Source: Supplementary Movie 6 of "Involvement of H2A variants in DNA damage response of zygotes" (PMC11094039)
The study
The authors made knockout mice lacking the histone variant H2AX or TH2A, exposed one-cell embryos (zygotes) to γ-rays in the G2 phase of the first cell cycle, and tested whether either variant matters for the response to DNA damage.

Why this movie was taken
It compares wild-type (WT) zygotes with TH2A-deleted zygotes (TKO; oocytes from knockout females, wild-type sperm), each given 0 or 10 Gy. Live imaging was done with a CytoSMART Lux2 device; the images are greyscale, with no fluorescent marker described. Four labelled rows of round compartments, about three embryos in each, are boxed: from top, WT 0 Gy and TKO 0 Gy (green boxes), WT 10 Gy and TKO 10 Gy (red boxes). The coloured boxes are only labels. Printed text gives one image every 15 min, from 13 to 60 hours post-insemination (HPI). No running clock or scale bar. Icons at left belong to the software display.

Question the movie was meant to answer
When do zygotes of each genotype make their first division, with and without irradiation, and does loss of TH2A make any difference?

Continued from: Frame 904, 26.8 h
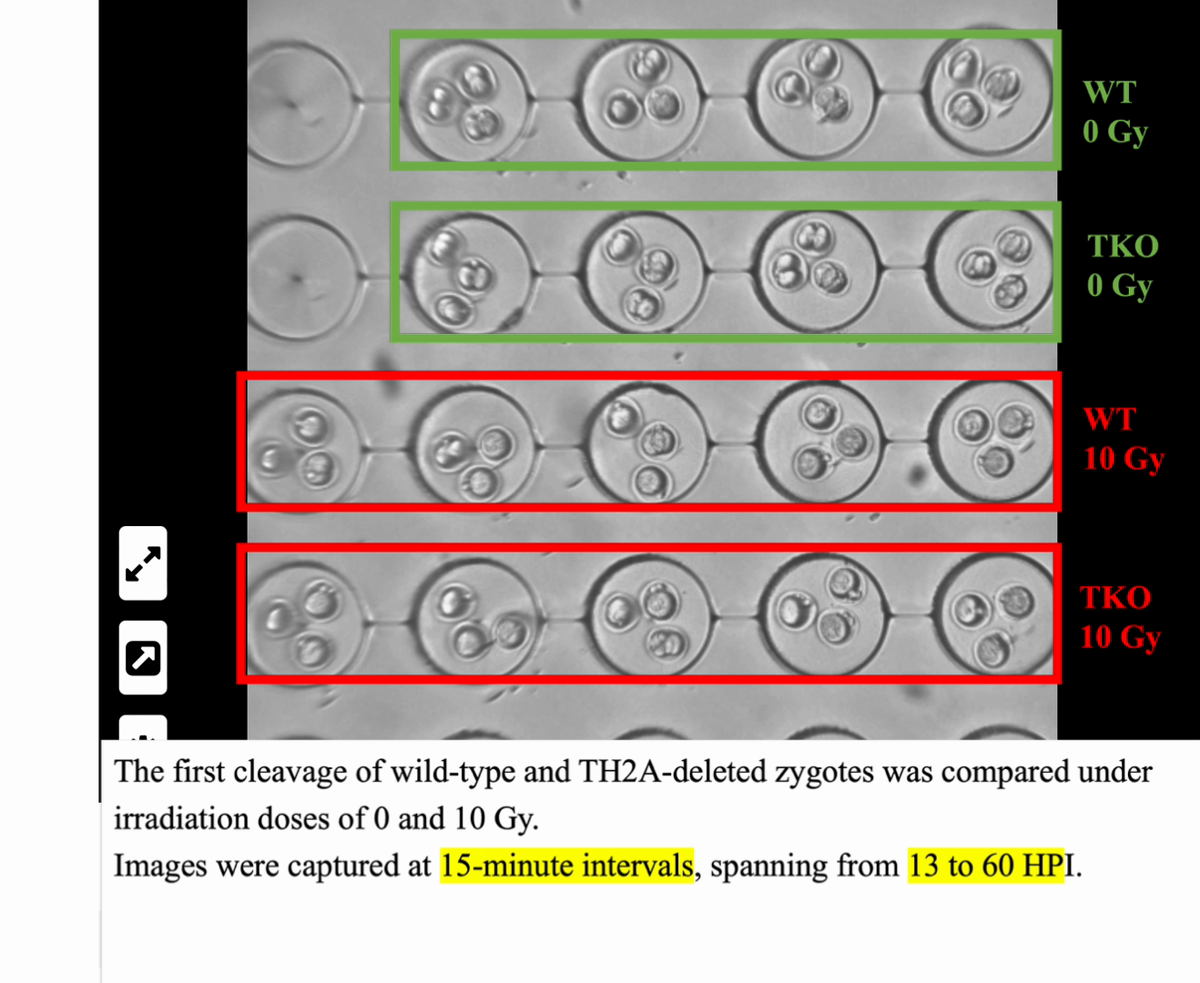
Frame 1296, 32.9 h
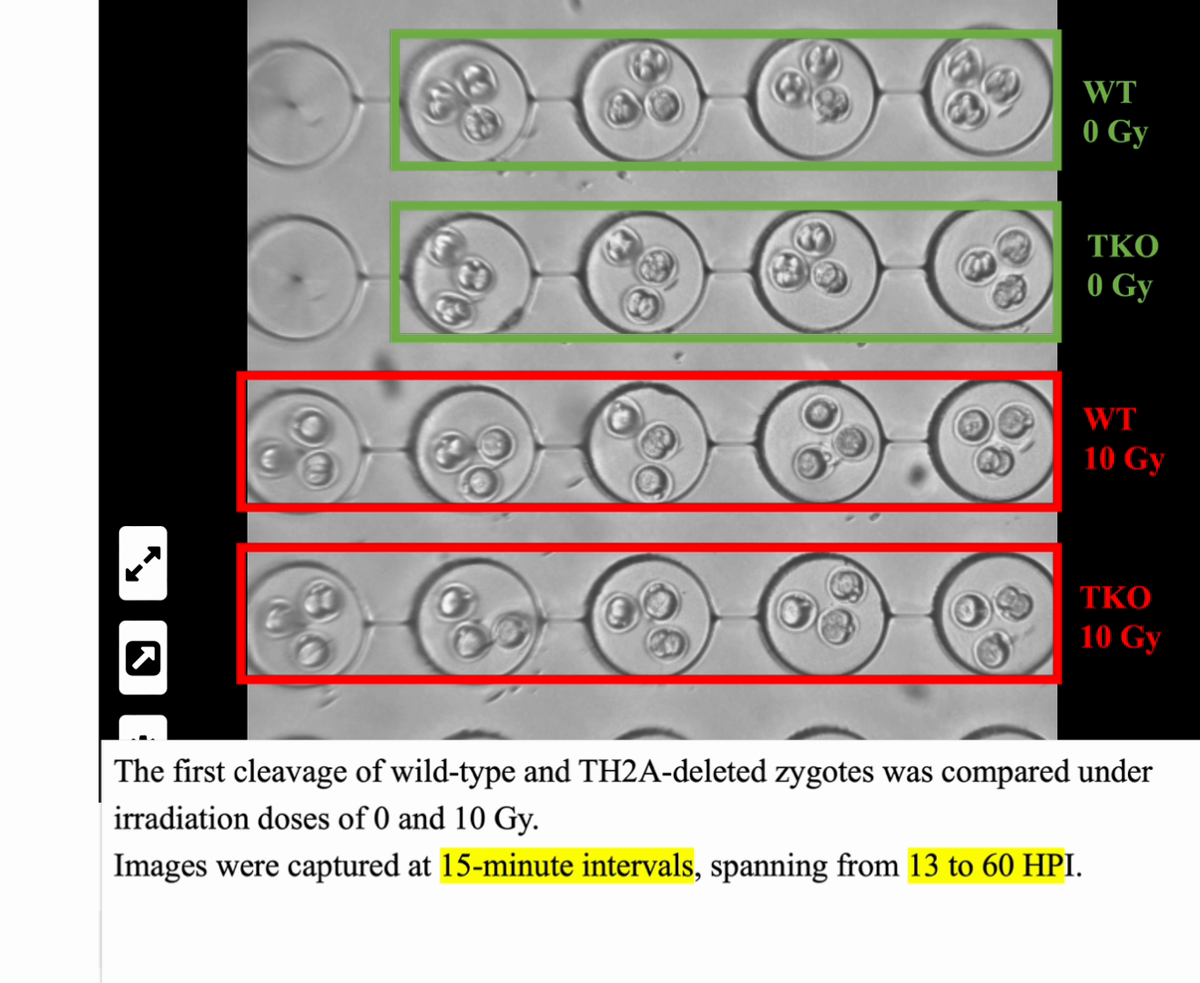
After some eleven hours without a release, a wave of irradiated zygotes leaves the block. Among TKO 10 Gy cells, the upper and lowest cells of the fourth compartment cleave at about 30.5 and 31.0 h, the upper edge cell of the last at 31.0 h, and the upper and left cells of the first at 31.2 and 31.9 h. The left cell of the third probably does so near 31 h. Among WT, the lowest cell of the last compartment cleaves at 31.9 h, and the uppermost of the fourth probably does at 31.8 h, with one blastomere above the other. Cdk1 has presumably overcome checkpoint inhibition in these cells, through repair or adaptation to remaining breaks. TKO is slightly ahead here, but WT was ahead among the early dividers, and many cells of both genotypes stay single.

Unirradiated embryos of both genotypes meanwhile make their second cleavage: one WT embryo from about 29.6 h, most others between 31 and 32.9 h, about 17 h after their first. The delayed first divisions therefore coincide with the second mitosis of controls, perhaps because both follow a shared cell-cycle or developmental timer.

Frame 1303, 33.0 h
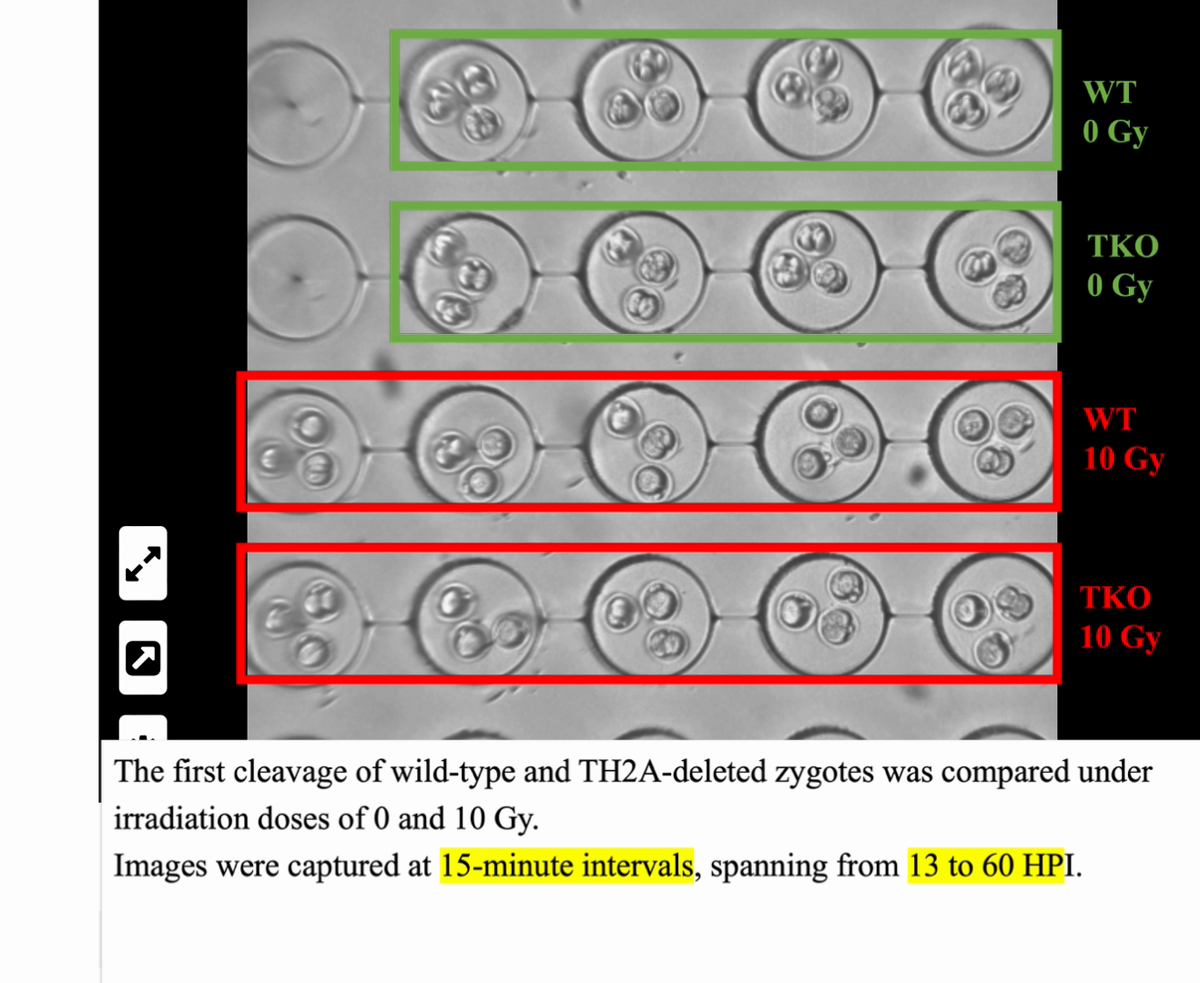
No embryo visibly changes state in this step. It spans only a few minutes, less than the 15 min between acquisitions, so this may even be the same image. The lack of change therefore says little about whether the radiation block is holding or releasing.

The irradiated cells that recently cleaved, including the lowest in the last WT compartment and the upper edge cell in the last TKO compartment, still show two lobes, but so short a step hardly tests whether those divisions are stable. Many other 10 Gy zygotes of both genotypes remain single, round and intact, probably still held before mitosis.

Most unirradiated embryos of both genotypes keep the extra internal boundaries of a second cleavage, while a few, WT and TKO, still look two-celled. Such a mixture fits embryos reaching their second mitosis at slightly different times. Nothing here separates TKO from WT.

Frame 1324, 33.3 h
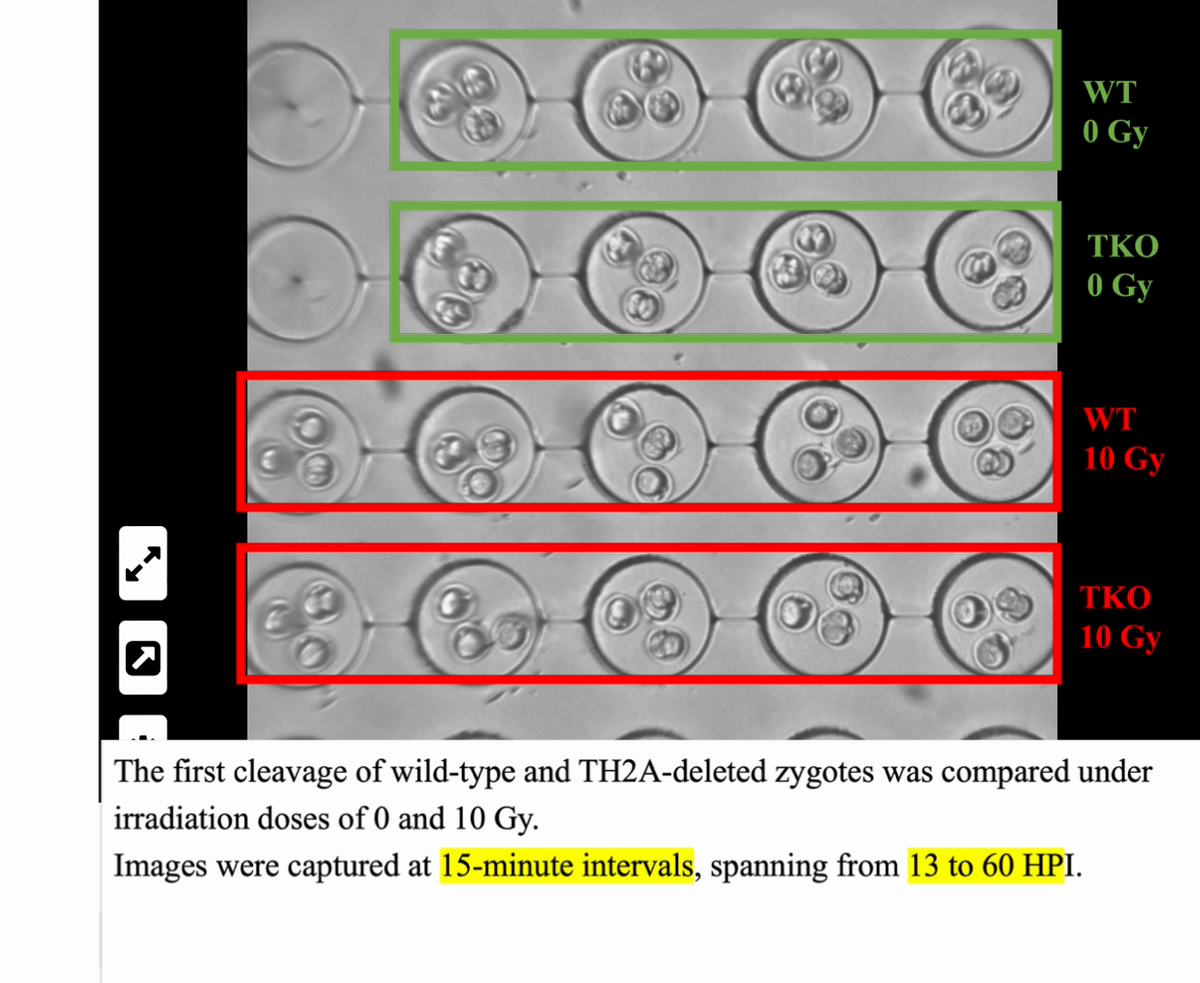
One more irradiated zygote of each genotype now seems to escape the block and cleave, almost in the same interval. In the third TKO 10 Gy compartment, the uppermost cell, a sister of the early divider, goes from round to two lobes with a boundary between them, and keeps that form to 33.3 h. In the second WT 10 Gy compartment, the cell nearest the third compartment makes a similar change, though its cleft is less distinct and needs to persist.

A switch within about one acquisition fits furrow closure at the end of mitosis. The dark spots inside the TKO cell, probably its pronuclei, blurred at about 33.0 h, one image before the cleft. That is the order expected if Cdk1-cyclin B first dissolves the nuclear envelopes and the furrow follows. Both cells cleave nearly 20 h after the first controls, and the TKO cell over 14 h after its sister, so release remains strongly cell-specific. The near-simultaneous WT and TKO events give no hint of a TH2A effect.

Several other 10 Gy zygotes remain single and intact, and unirradiated embryos show no clear new division.

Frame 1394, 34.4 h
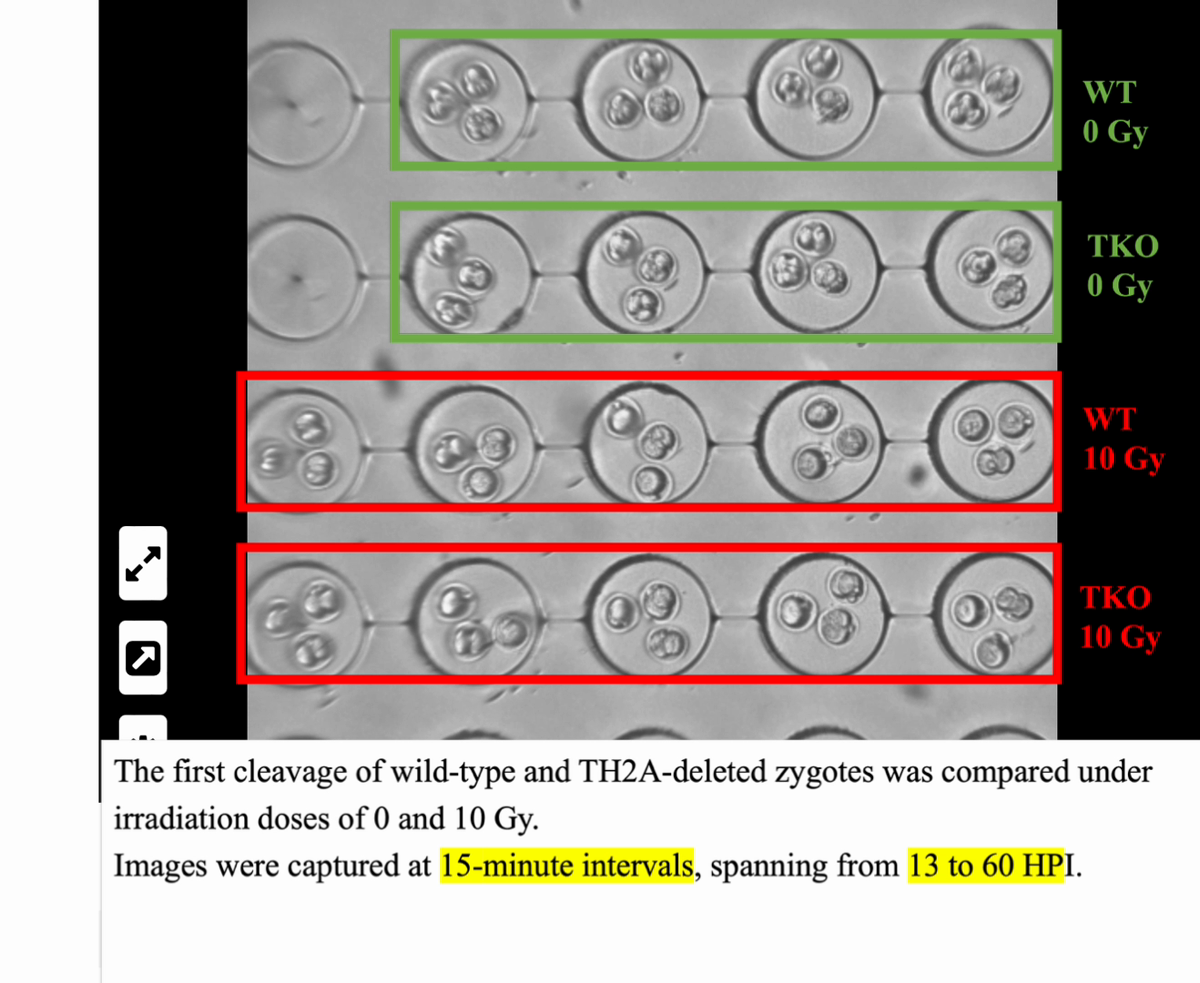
Four more irradiated zygotes, two of each genotype, leave the block and cleave almost together near 33.7 h. In the first WT 10 Gy compartment, the upper cell and the left cell each go from one profile to two lobes. In the first TKO compartment the lowest cell does the same, and so does the lower cell beside the out-of-focus sister in the second. All keep their clefts to 34.4 h. This fast, stable switch fits cytokinesis, about 20 h after the first control cleavages. The out-of-focus sister in the second TKO compartment also changes outline at that moment, but I cannot tell a cleavage from a rotation.

The boundary in the WT cell that changed near 33.3 h also persists, strengthening the reading that it cleaved. WT and TKO releases therefore overlap closely, without an obvious TH2A effect, and several cells of both genotypes remain single and intact.

Among unirradiated embryos, the last few two-celled ones follow: the lowest TKO embryo in the second boxed compartment gains extra boundaries around 33.8 h, and one WT and another TKO embryo do so at about 33.5 h, probably their second cleavage.

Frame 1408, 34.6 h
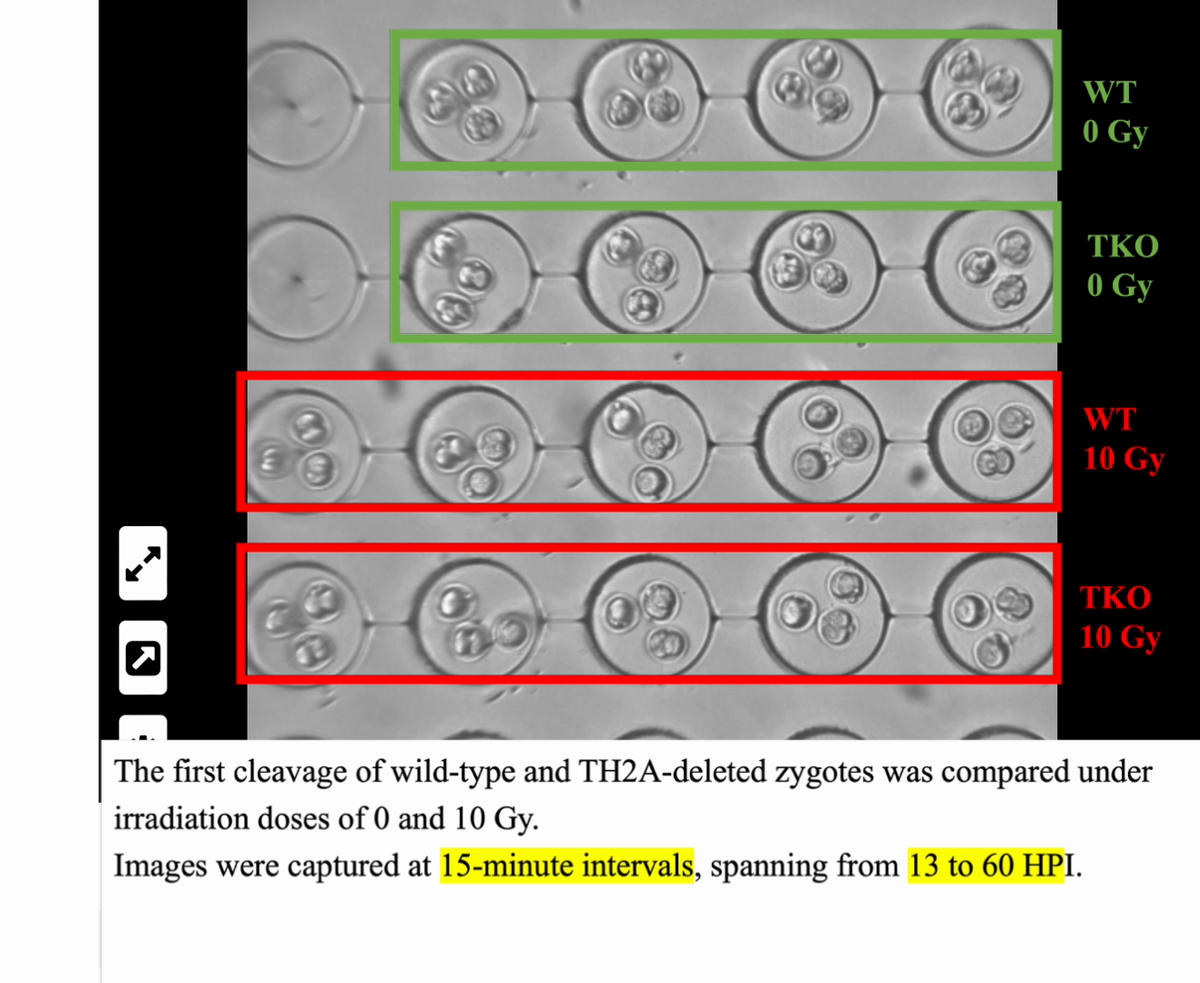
No embryo visibly changes state over these roughly 10 minutes, which is about one acquisition interval at most. The irradiated cells that cleaved near 33.7 h, two in the first WT compartment and one in each of the first two TKO compartments, keep their two lobes. In the second TKO compartment the upper left sister is still single, and the out-of-focus one is still unclear. The interval is long enough for a furrow to show if one had been closing, so no further irradiated cell appears to have been in cytokinesis just now. It is too short to say whether checkpoint release has paused, since a cell could already have reactivated Cdk1 and be assembling a spindle while still looking round.

Single irradiated cells of both genotypes remain intact, without obvious shrinkage or fragmentation, so they still look delayed rather than dying. The lowest unirradiated TKO embryo in the second boxed compartment keeps its extra internal boundaries, which favours a second cleavage over a passing rotation. Nothing here separates TKO from WT.

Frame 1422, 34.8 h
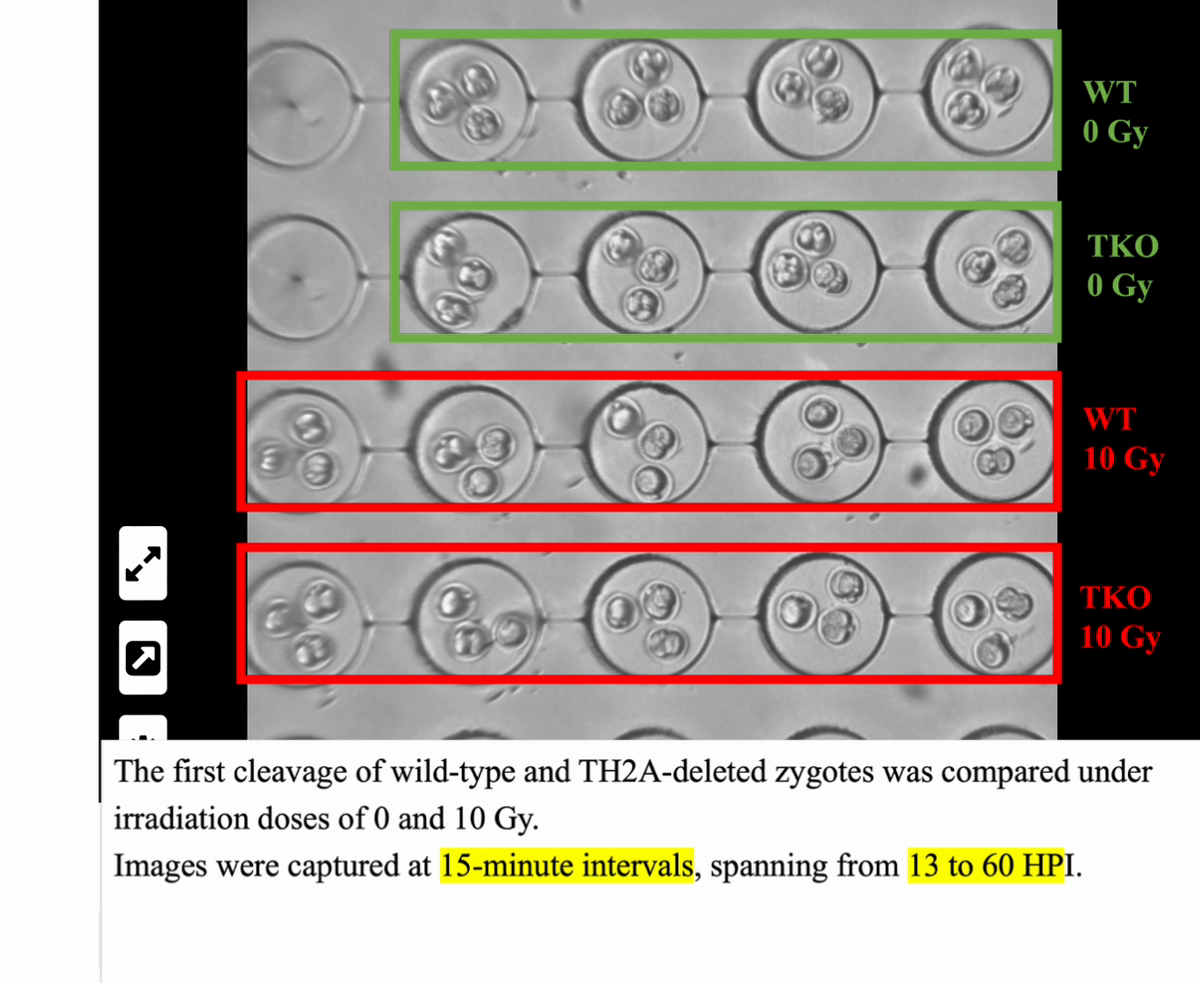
No embryo clearly changes state over these roughly 10 minutes, less than one acquisition interval, so at most one new image separates the two views. The second TKO 10 Gy compartment keeps its recently cleaved lower cell as two lobes, and its upper left sister still looks single. The lowest cell in the fourth TKO compartment keeps the cleft it formed near 31.0 h, between two similar lobes; a boundary stable for more than three hours fits a completed cleavage. Small shifts of such boundaries are probably blastomeres settling or a small rotation.

The remaining single 10 Gy cells of both genotypes stay round and intact, still delayed over 21 h after the first controls cleaved. Any of them could already be preparing for mitosis without showing it. The unirradiated embryos gain no obvious new boundaries, and nothing here separates TKO from WT.

